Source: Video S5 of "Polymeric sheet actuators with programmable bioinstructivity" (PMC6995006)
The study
The authors grow human adipose-derived stem cells (hADSCs) on shape-memory polymer sheets. A programmed sheet (p-SMPA) is made to change shape reversibly when temperature is cycled between 37 and 10 °C, so its cells receive both a thermal and a mechanical stimulus; a non-programmed sheet (np-SMPA) gives the thermal stimulus only. They test how the cells respond to each.

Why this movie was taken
It is the calcium recording for the two stimuli together, as the label says (p-SMPA, ΔT+ Δε+; ΔT is temperature change, Δε is sheet shape change). Companion movies show np-SMPA and glass. Cells are in competitive differentiation medium. Green is Fluo-4, a calcium indicator that is brighter when intracellular calcium rises. Single panel, laser scanning confocal; the label at top left gives the temperature stage ("37 °C" in the first frame, "Heating" in the last). Images were taken every 5 s for a stated 18 min; the file has 202 frames, slightly fewer than that implies, and no clock is printed. Scale bar 50 µm.

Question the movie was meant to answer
Does intracellular calcium in the cells change during a temperature cycle on the programmed sheet, and if so when and in which cells?

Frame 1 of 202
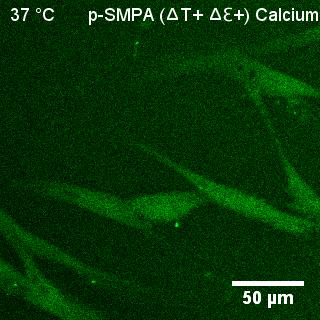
These human adipose-derived stem cells are at rest at 37 °C, holding cytosolic calcium low: Fluo-4 is dim and fairly even along each cell body, and no cell stands out as firing. Differences in brightness between cells may reflect dye loading, thickness or focus as much as calcium, since Fluo-4 reports intensity rather than concentration. The cells are spread and spindle-shaped, with long tapering processes that overlap or touch neighbours, so they are anchored to the sheet and should feel it deform.

Resting cells generally keep cytosolic calcium near 100 nM, roughly ten-thousand-fold below the medium, by pumping it out across the plasma membrane (PMCA) and into the endoplasmic reticulum (SERCA). Stretch-gated channels such as Piezo1, or release from the ER through IP3 receptors, can raise it within seconds. Cooling slows the pumps and can gate some TRP channels, while sheet movement loads adhesions and the actin cytoskeleton. The cycle applies both stimuli together, so this movie alone cannot separate them; the non-programmed sheet is the comparison for that. Cooling also tends to alter Fluo-4's own fluorescence and calcium binding, so transients in individual cells would be stronger evidence than a uniform shift. One frame cannot exclude spontaneous oscillations.

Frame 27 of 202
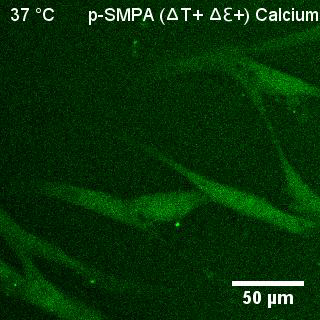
The cells hold their resting calcium steady through about two minutes at 37 °C. Fluo-4 stays dim and even along each cell body and into the long processes, and no cell brightens beyond frame-to-frame noise or passes a wave to a neighbour it touches. Leak into the cytosol and removal by the pumps are therefore probably in balance. The cells also keep their spindle shape and contacts, with no sign of retraction or rounding.

This stretch gives each cell its own baseline for the cooling to come. Human mesenchymal stem cells in other studies often show spontaneous calcium oscillations, with periods of minutes, and none is evident here. Two minutes is short for such slow rhythms, though, so a single later transient would not by itself prove a response to the stimulus; many cells rising together as the temperature stage changes would be more convincing.

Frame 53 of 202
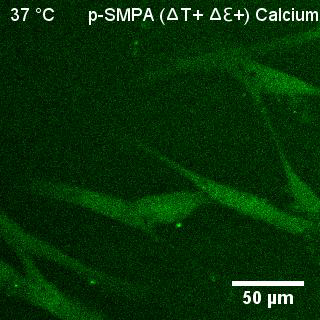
The cells still hold calcium at its resting level, now about 4.3 minutes into the 37 °C stage. Fluo-4 stays low in every cell body and process, and none of the cells flashes, oscillates or passes a wave across its contacts. Small differences in brightness are no larger than the flicker between neighbouring frames or a slight change of focus would give, so they are not evidence of calcium release or entry.

The cells also keep their elongated shapes and attachments. The whole group moves by less than half a micron, so the sheet is essentially still and any later displacement belongs to the temperature cycle.

The doubled baseline makes fast spontaneous spiking in these cells less likely, although rhythms slower than several minutes remain possible. It also suggests that repeated laser scanning alone does not trigger calcium transients here, so a later rise shared by several cells would be easier to attribute to the temperature cycle.

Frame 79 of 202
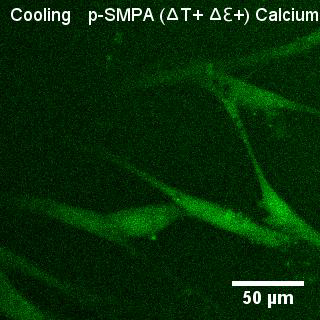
The cells have entered cooling, and the sheet beneath them is now moving. The stage changes near 5 minutes. The sheet first carries the group about 12 µm one way, then reverses at about 6 minutes, so by 6.5 minutes the cells lie about 20 µm from their starting place. Neighbours move together and keep their spacing, shapes and contacts, so they ride the sheet without measurable stretching of individual cells.

Fluo-4 first loses contrast as the background rises, then brightens in the central spindle cell, including its middle, and in the cell to its right, along its process. The cell left of the spindle and the branched cell above change little, and those at the lower left look dimmer as they leave the field. A modest calcium rise in some cells is possible, through stretch-gated entry or cold-slowed pumps. However, the edges sharpen and the background falls as these cells brighten, so refocusing on a bending sheet may explain much of it, and cold can alter Fluo-4 itself. No cell flashes or passes a wave, so this is not yet a clear transient.

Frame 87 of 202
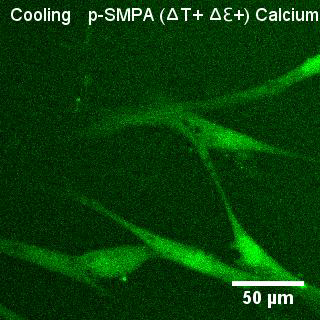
The right-hand cell is probably raising its calcium first, now about 7.2 min in. In the first 10 s its Fluo-4 climbs by about a quarter while the branched cell and the cell-free sheet become dimmer, so the rise belongs to that cell and is hard to blame on shared focus alone. It nears its maximum within about 30 s and then levels off.

At about 6.75 min every cell and the background step up together in one 5 s frame, which is a change of focus or light collection. Over the next 25 s the background is steady, yet the branched cell gains about 40%, the left-hand cell 20% and the spindle cell 10%. This cell-by-cell order, with no wave crossing the contacts, suits calcium entry outpacing cold-slowed PMCA and SERCA pumps at different times in different cells; channel opening or ER release could also give the right-hand cell's faster climb.

The sheet carries the group another 35 µm or so, holding the pace it had reached just before. Neighbours keep their spacing, so strain on each cell remains too small to see, though stretch-gated entry is not excluded. Cold-altered dye may also contribute. The very bright body at the upper right has only just been carried into view and lacks a baseline.

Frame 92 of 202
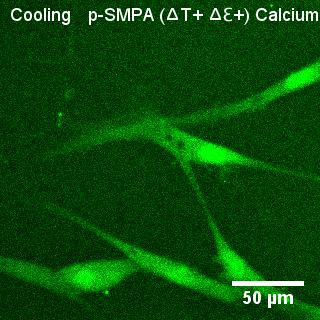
The calcium rise is probably spreading to more cells, but each on its own schedule. About 7.4 min in, Fluo-4 climbs steeply in the branched cell's thick body, by about a third within 10 s, and then reaches the top of the recorded range, so whether calcium keeps rising there cannot be read. The left-hand cell, which had lagged, gains nearly half again, mostly over 20 s and a few seconds behind the branched cell. The right-hand cell, earlier the strongest riser, stays level. The thin process between the branched and right-hand cells carries no bright front, so a wave through that contact is unlikely.

The branched cell's quick step fits channel opening or ER release better than a slow pump imbalance alone; slowed pumps could then keep calcium high. The brightest zones are ovals of nuclear size, and calcium diffuses readily into nuclei, where Fluo-4 often looks brighter than in the surrounding cytoplasm.

The sheet carries the group another 15 µm or so with spacing unchanged. The background rises only slightly, but tilt may also bring nuclei into the confocal plane, which could mimic part of this staggered brightening.

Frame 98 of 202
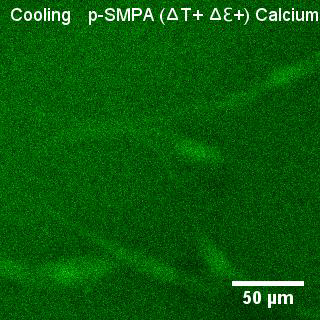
The cells are being carried out of the confocal plane by the moving sheet, so their calcium cannot be followed through this interval, now about 8.1 min in. For the first 10 s the Fluo-4 signal holds in the branched and left-hand cells, so the raised calcium suggested earlier had not visibly been cleared. Every cell then fades together over about 20 s, fastest at the end. Calcium removal by PMCA and SERCA would dim the cells, but it would not blur their edges, erase thin processes before thick bodies, or raise the background between cells.

The group also shifts about 12 µm with spacing unchanged, so the sheet is probably bending in depth as well as sliding, and the cells are not visibly rounding or detaching.

Focus alone can thus change brightness greatly within seconds, which weakens my reading of the branched cell's quick step as channel opening or ER release. Its staggered timing still differs from this shared fade, so a real calcium rise remains possible.

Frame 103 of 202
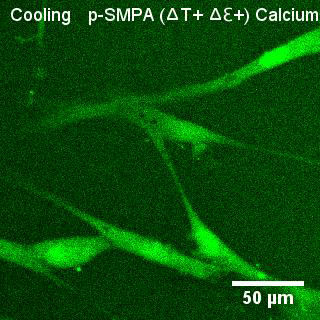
The cells come back into the confocal plane with their calcium signal still high, now about 8.5 min in, which confirms that the previous fade was loss of focus and not clearance by PMCA and SERCA. Fluo-4 returns in every cell within 5 s, dips together, then strengthens over 15 s as edges sharpen and the background falls. Such a shared rebound is too synchronous to be a calcium response.

With focus restored, the cells look much brighter than at 37 °C, so sustained calcium elevation is probable, with cold-slowed pumps a plausible cause, though altered dye behaviour could contribute. The rise is uneven: the upper-right, right-hand and left-hand cells are brightest, in nuclear-sized ovals close to the top of the recorded range, while the branched cell's body is more modest than before the focus loss. Its earlier quick step may therefore have owed something to focus, or its calcium may have begun to fall.

The sheet carries the group another 13–15 µm, yet spacing holds and the thin process bridging the branched and right-hand cells stays continuous, so the cells remain attached and intact.

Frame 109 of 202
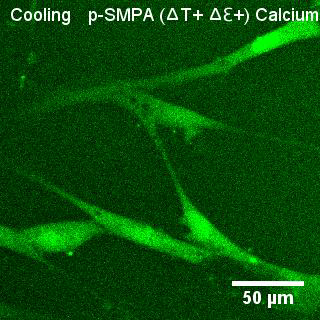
The cells hold their raised Fluo-4 signal as a plateau, now about 9 min in, with no transient, wave or clear return toward the 37 °C level. If calcium is truly raised, entry and removal have probably reached a new balance, as cold-slowed PMCA and SERCA pumps would allow; a brief release from the ER would usually be cleared sooner. The upper-right cell stays brightest, but its nuclear-sized oval is near saturation and could hide a further rise. The left-hand cell's bright centre softens slightly, and the branched cell's finest process fades into a rising background, so a small focus change is likelier than calcium clearance.

The sheet carries the group another 11–13 µm with spacing and contacts kept, so continued movement triggers no visible new response.

Small round spots in the branched cell persistently exclude dye. They are probably vacuoles or lipid droplets, the latter plausible in differentiation medium, but Fluo-4 cannot identify them.

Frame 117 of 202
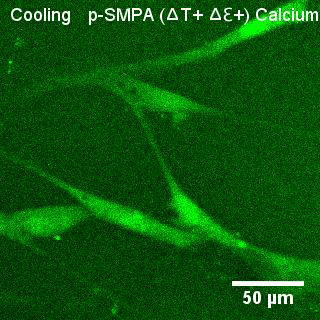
Most cells still hold the raised Fluo-4 plateau late in cooling, now about 9.7 min in, with no transient or wave. The central spindle cell, right-hand cell and upper-right cell keep their bright nuclear-sized zones, so calcium removal has not visibly overtaken entry in them. A plateau now lasting over a minute since focus returned fits sustained slowing of PMCA and SERCA better than a brief ER release, though a lasting cold effect on the dye would look similar.

The left-hand cell is the exception: its bright central oval fades by about a third of its height above background, into a cytoplasm that dims less, while the spindle cell touching it stays bright. Calcium clearance in this one cell is a real possibility, because its outline and the bright particle beside it stay sharp, so the cell is not simply going out of focus. Its nucleus could still be leaving the confocal plane, since nuclei sit higher than the cell edge, and the background rises as the branched cell's fine process blurs.

The sheet carries the group another 13 µm, slightly slower than before, with spacing and contacts unchanged. Its actuation may be slowing as the temperature approaches its minimum, but the calcium signal does not visibly follow that change.

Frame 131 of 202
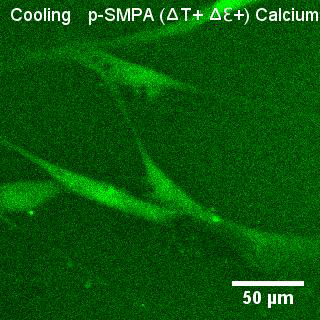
The right-hand cell loses much of its raised Fluo-4 signal between about 9.7 and 10.8 min, and the left-hand cell keeps fading too, while the spindle cell lying between them holds its plateau. The right-hand cell's nuclear-sized bright zone fades gradually, mostly over the second half of this interval, and no wave passes between cells. Calcium clearance in single cells, each at its own time, fits this pattern: a flat sheet tilting out of the confocal plane should not dim the cells on both sides and spare the one in the middle. Focus may still add to it, because nuclei can lie at different heights, the thin bridge to the branched cell fades and the background rises slightly. The spindle cell and the branched cell's thick body stay bright, so there is no general return to the 37 °C level.

Slowed PMCA and SERCA could therefore keep calcium high in some cells while others regain balance. A cold effect on the dye alone would be expected to act on all of them.

The sheet carries the cells another 25 µm or so at a nearly steady pace, so my suggestion that actuation was slowing is not supported. Spacing is unchanged, and any strain on each cell remains too small to see.

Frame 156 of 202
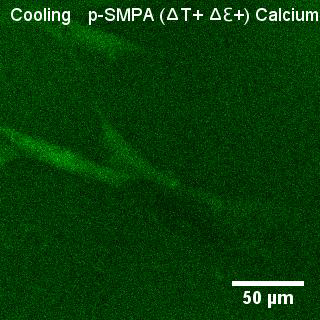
The right-hand cell completes its decline early in this interval: by about 11.6 min its nuclear-sized zone has gone, and by about 12.4 min it stands no higher above the background than it did at 37 °C. The spindle cell stays brightest and the branched cell holds, so calcium has probably been cleared in one cell while its neighbours keep theirs raised, although the right-hand cell's position in depth may have changed as well. No transient or wave appears.

From about 12.6 min all visible cells lose signal together within 20 s, too abruptly and uniformly to be clearance by PMCA and SERCA. The background between them also falls, edges soften and the thin bridge disappears. Changing cytosolic calcium cannot darken the cell-free background. The sheet has probably carried the cells out of the confocal plane again, although background rose in the earlier fade, so a drop in illumination or collected light is also possible. Calcium is unreadable here.

The sheet moves the cells about 37 µm with spacing kept, slowing from roughly 8 to 5 µm per 20 s. Actuation may be nearing its limit, without a calcium change shared by all cells beforehand.

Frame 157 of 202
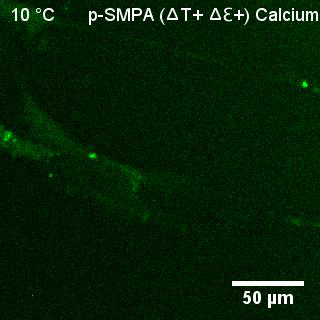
The cells have reached the 10 °C stage, but this step at about 13 min does not show a calcium response. Fluo-4 drops in the spindle and right-hand cells within one frame, and the cell-free background darkens too. PMCA and SERCA, slowed by cold, could hardly clear calcium so fast, and clearance would not darken the background. A new focal plane or changed light collection is likelier.

The recognisable cells also jump about 60 µm together, with spacing kept, after moving only about 4 µm per 20 s. That suggests a gap in recording or a repositioning at the stage change, so it should not be read as a burst of actuation or strain.

Small bright spots now stand out, one on the right-hand cell's process, where a fainter spot was already present, and others away from any clear cell body. They are probably dye trapped in vesicles or debris, not local calcium release. The cells' outlines remain faint but continuous, with no evident rounding.

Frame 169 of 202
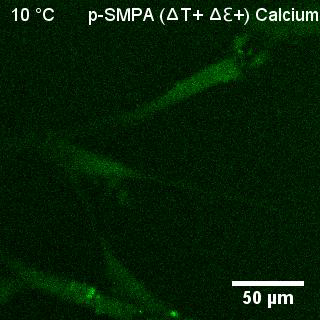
The cells are being carried back by the sheet at 10 °C and show no new calcium transient through 14.0 min. The group moves about 30 µm one way in 10 s, then reverses about 15 s after the 10 °C label and travels nearly 150 µm over 50 s, slowing smoothly from about 40 to 18 µm per 10 s. This return runs almost exactly opposite to the drift of late cooling, and its smooth slowing suits sheet recovery better than stage repositioning, although repositioning could have produced the first jump. If so, recovery began before the heating label. Spacing between the cells' bright spots stays within a few percent, so the cells ride intact, and the thin bridge between neighbours persists.

Fluo-4 strengthens in all cells as the background rises, then fades in all by the last 10 s, which indicates focus or light collection, not calcium. Even when outlines are sharp, the cells are evenly dim and lack the bright nuclear-sized zones seen in cooling. Calcium may have fallen, which slowed pumps alone would not predict, unless acquisition changed.

The bright spots travel with the cells, supporting trapped dye; one cluster I could not place last time sits inside the central spindle cell.

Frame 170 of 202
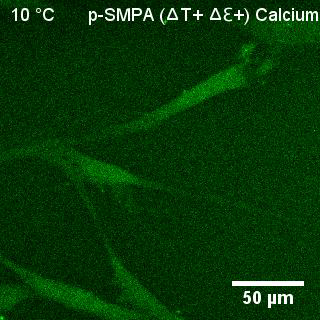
The cells come back into clearer view within one 5 s step, about 14.1 min in, but this is not a calcium response. Fluo-4 rises together in every cell and in the cell-free background, while edges sharpen and thin processes between neighbours reappear. Channel opening or ER release could brighten cells this fast, but would not brighten the empty sheet. A new focal plane, perhaps with changed light collection, fits better.

The cluster of bright spots inside the central spindle cell vanishes as that cell's body brightens, so it probably lies at a different depth, as dye-filled vesicles could. That also argues against a simple gain in illumination.

Even in better focus, the cell bodies are fairly uniform and lack the nuclear-sized bright zones of cooling. Lower calcium remains possible, but a different optical section could also miss the nuclei.

The sheet carries the group another 7–9 µm at roughly its recent pace, with no visible stretching or detachment.

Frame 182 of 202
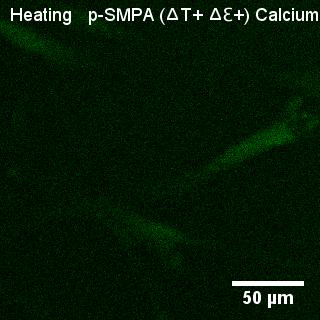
The cells pass into heating at about 14.7 min without a calcium transient, and their Fluo-4 signal continues a decline that had already started at 10 °C. For the first 20 s the cell bodies and the background dim by similar amounts, so the bodies keep their height above the background and edges sharpen, as expected with better focus. Cells and background then dim together and gradually through 15.1 min, thin processes vanishing before thick bodies. Warming should speed PMCA and SERCA, so some calcium clearance is possible, and warmer Fluo-4 may emit less. However, neither clearance nor the label change explains a darkening cell-free background, so loss of focus or light collection probably dominates.

The sheet carries the group about 50 µm in the same direction as before, slowing smoothly from roughly 13 to 5 µm per 10 s with no break at the heating label. The motion is therefore the tail of a return that began at 10 °C, and heating visibly adds nothing to it.

Neighbours keep their spacing, and the upper-right cell keeps its blunt end beside lobes and dye-excluding rounds, probably vacuoles or lipid droplets, so nothing visibly retracts.

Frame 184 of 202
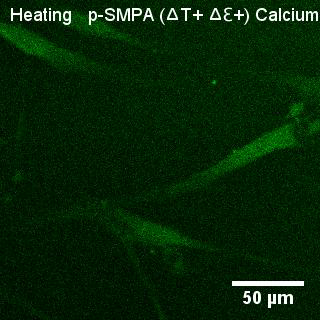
The cells recover their Fluo-4 signal within 10 s, by about 15.25 min, but this is probably refocusing and not a calcium response to heating. In the first 5 s every cell brightens along with the cell-free background. In the next 5 s the background falls much further than the cell bodies do and their edges sharpen. Channel opening or ER release could raise calcium this fast, but neither would brighten empty sheet or bring back the separate bright spot that lies away from any cell, likely debris or trapped dye. The rapid recovery also suggests that the preceding fade was mostly optical, with little clearance by PMCA and SERCA.

The signal is fairly even along each cell, without the nuclear-sized bright zones of cooling, and no wave crosses between neighbours. A small calcium rise hidden beneath the refocusing cannot be excluded.

The sheet carries the cells only about 3–5 µm. Fine processes below the branched cell reappear continuous, so their earlier disappearance was not retraction.

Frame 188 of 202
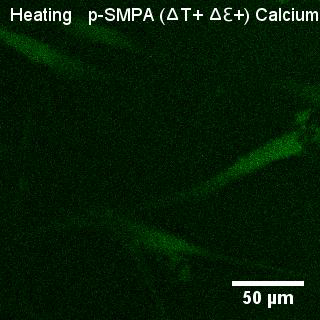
The cells show no calcium transient as heating continues to about 15.6 min; their Fluo-4 signal fades again, unevenly, and probably mostly through focus. The cell-free background darkens most in the first 5 s, when the isolated bright spot also shrinks to a faint blur and the fine processes below the branched cell weaken. PMCA and SERCA cannot clear signal from debris or empty sheet, so the shared part of this fade is optical.

The thick bodies of the upper-right and branched cells lose only about a fifth of their height above the background, while the upper-right cell's tapering process and the pair at the upper left lose about a third and the spot about three quarters. Calcium would tend to even out along a connected cytoplasm, so a confocal plane that still cuts the thicker bodies but misses the thin parts is the simpler explanation. Some clearance by warming pumps could still be hidden beneath it.

The sheet carries the group about 7 µm in 20 s, slower than earlier in heating. Spacing holds and the blunt end keeps its lobes, so nothing suggests contraction or detachment.

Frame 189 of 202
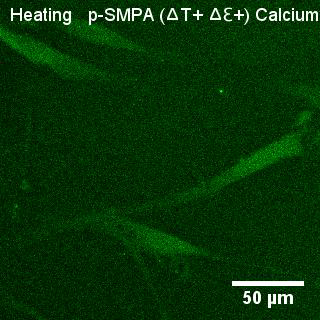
The cells regain Fluo-4 signal within one 5 s step, by about 15.7 min of heating, but this is another refocusing and not a calcium response. Every cell brightens, the pair at the upper left most clearly, while the cell-free sheet brightens too and the isolated spot returns sharp. Channel opening or ER release could act this fast, but neither would restore debris or light up empty sheet.

The thin structures recover most: the upper-right cell's tapering process doubles its height above the background and the fine processes below the branched cell reappear, while the upper-right cell's thick body gains only about a tenth and its blunt end and dye-excluding rounds soften. The confocal plane has probably moved closer to the sheet, where thin processes lie. This supports reading the previous uneven fade as optical, leaving little room for rapid clearance by PMCA and SERCA.

The cells shift only about 1 µm with spacing kept, and no wave or nuclear-sized bright zone appears. A small calcium change could still be hidden.

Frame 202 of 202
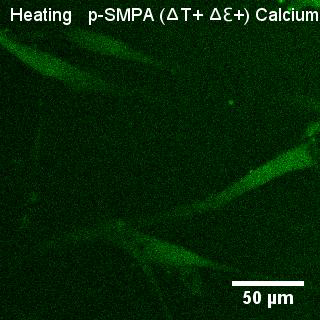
The cells end the recording, at about 16.8 min and still heating, with calcium apparently steady. Over the last 65 s the upper-right cell's body holds its Fluo-4 signal, and its neighbours change little as the background gradually falls. No cell flashes or passes a wave. The isolated spot softens and the fine processes below the branched cell weaken while thick bodies persist, so the confocal plane is probably lifting off the sheet again.

The sheet carries the group only about 10 µm, slower than earlier in heating, with spacing and the upper-right cell's blunt end kept. Recovery may be nearing completion, without visible retraction. A much brighter cell edge enters at the upper right, but it arrives already bright and has no baseline, so it is not evidence of a response.

Overall, the best candidate for a calcium change remains the uneven rise during cooling, probably from cold-slowed pumps or altered dye, sustained in some cells and lost earlier in others. Heating triggers no clear transient. The branched cell, followed since 37 °C, ends somewhat dimmer than it began, so its raised signal has reversed, but unstable focus prevents saying when.

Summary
Resting stem cells keep cytosolic calcium low by balancing leak against removal by PMCA and SERCA; stretch, cold or ER release can upset that balance. For about 5 min at 37 °C the cells held a dim, even Fluo-4 signal without oscillations. Early in cooling the signal rose two- to threefold above background, cell by cell: the right-hand and spindle cells near 6.5–6.8 min, the branched and left-hand cells near 7.2–7.4 min, strongest in nuclear-sized ovals. After a focus loss near 8.1 min, the spindle and branched cells stayed above their 37 °C level until about 12.6 min, while the left-hand cell faded from about 9 min and the right-hand cell fell back to its resting contrast by about 12.4 min. This fits an upset of entry and removal that each cell resolves on its own schedule, with cold-altered dye and focus contributing.

Signal fell abruptly across cells and background from 12.6 min and again at the 10 °C label (13 min), which clearance cannot explain. At 14.1 min the cells were evenly dim and without bright ovals. Heating (from 14.7 min) brought only focus-like changes. The sheet carried the cells throughout, with spacing and contacts kept; it turned back about 15 s after the 10 °C label, and that return simply slowed through heating.

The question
The movie answers it partly. A calcium rise during cooling is probable and uneven: frames 77–92 show it developing in the right-hand, spindle, branched and left-hand cells, with the upper-right cell entering already bright. Frames 103–150 show it kept in the spindle and branched cells but lost in the right-hand and, largely, the left-hand cell. The best evidence is cell-specific change against a steady or opposite background: the right-hand cell rising in frames 79–81, and the branched and left-hand cells in frames 82–87. Frames 1–53 show no spontaneous activity, and frames 182–202 no clear response to heating. The branched cell, present from first to last, ends somewhat dimmer than it began, so its rise reversed, though the step at frame 157 and unstable focus prevent timing it.

This film alone cannot separate thermal from mechanical causes. In the companion film on the non-programmed sheet, three cells show a rise at least as large during cooling, with the same nuclear-sized ovals, half complete near 7.7–7.9 min and kept to the end of cooling. Strain is therefore not needed for such a rise. The earlier, more staggered rise here could reflect strain, but a few cells in one film each cannot show it. That film and the one on glass also darken, cells and background together, soon after the 10 °C label, so that fall is probably optical in part.

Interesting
The nuclear-sized ovals brighten most during cooling and are absent in the same cells at 14.1 min. Nuclear calcium may rise, which could influence transcription, or Fluo-4 may simply report more brightly there. Confidence is moderate that the ovals are real, since the non-programmed sheet shows them too, and low for the cause. A nuclear-targeted ratiometric sensor with z-stacks would test it.

Neighbouring cells rise and fall on different schedules, with no wave crossing their contacts; the spindle cell stays bright while cells on both sides of it fade. Cells may differ in channels, pump capacity or differentiation state, and gap-junction coupling may be weak. On glass, single cells fire transients lasting up to about a minute already at 37 °C, so some cells in this system can be active without any stimulus. Confidence is moderate for the stagger, low for the cause. Focus-locked imaging could compare Piezo1 or TRP blockers with calcium-free medium, followed by single-cell marker staining; dye transfer would test coupling.

Spacing between cells stays constant within a few percent while the programmed sheet moves them well over 100 µm, several times farther than the roughly 25 µm seen on the non-programmed sheet. Local strain along the imaged plane may be small, so bending, flow or cold could be the main stimulus; stretch that sets off calcium oscillations in other human mesenchymal stem cells reached about 30% strain in the substrate (PMC4203723). Confidence is fairly high for the spacing, low for that inference. Beads embedded in the sheet and adhesion-tension sensors would measure what each cell feels.

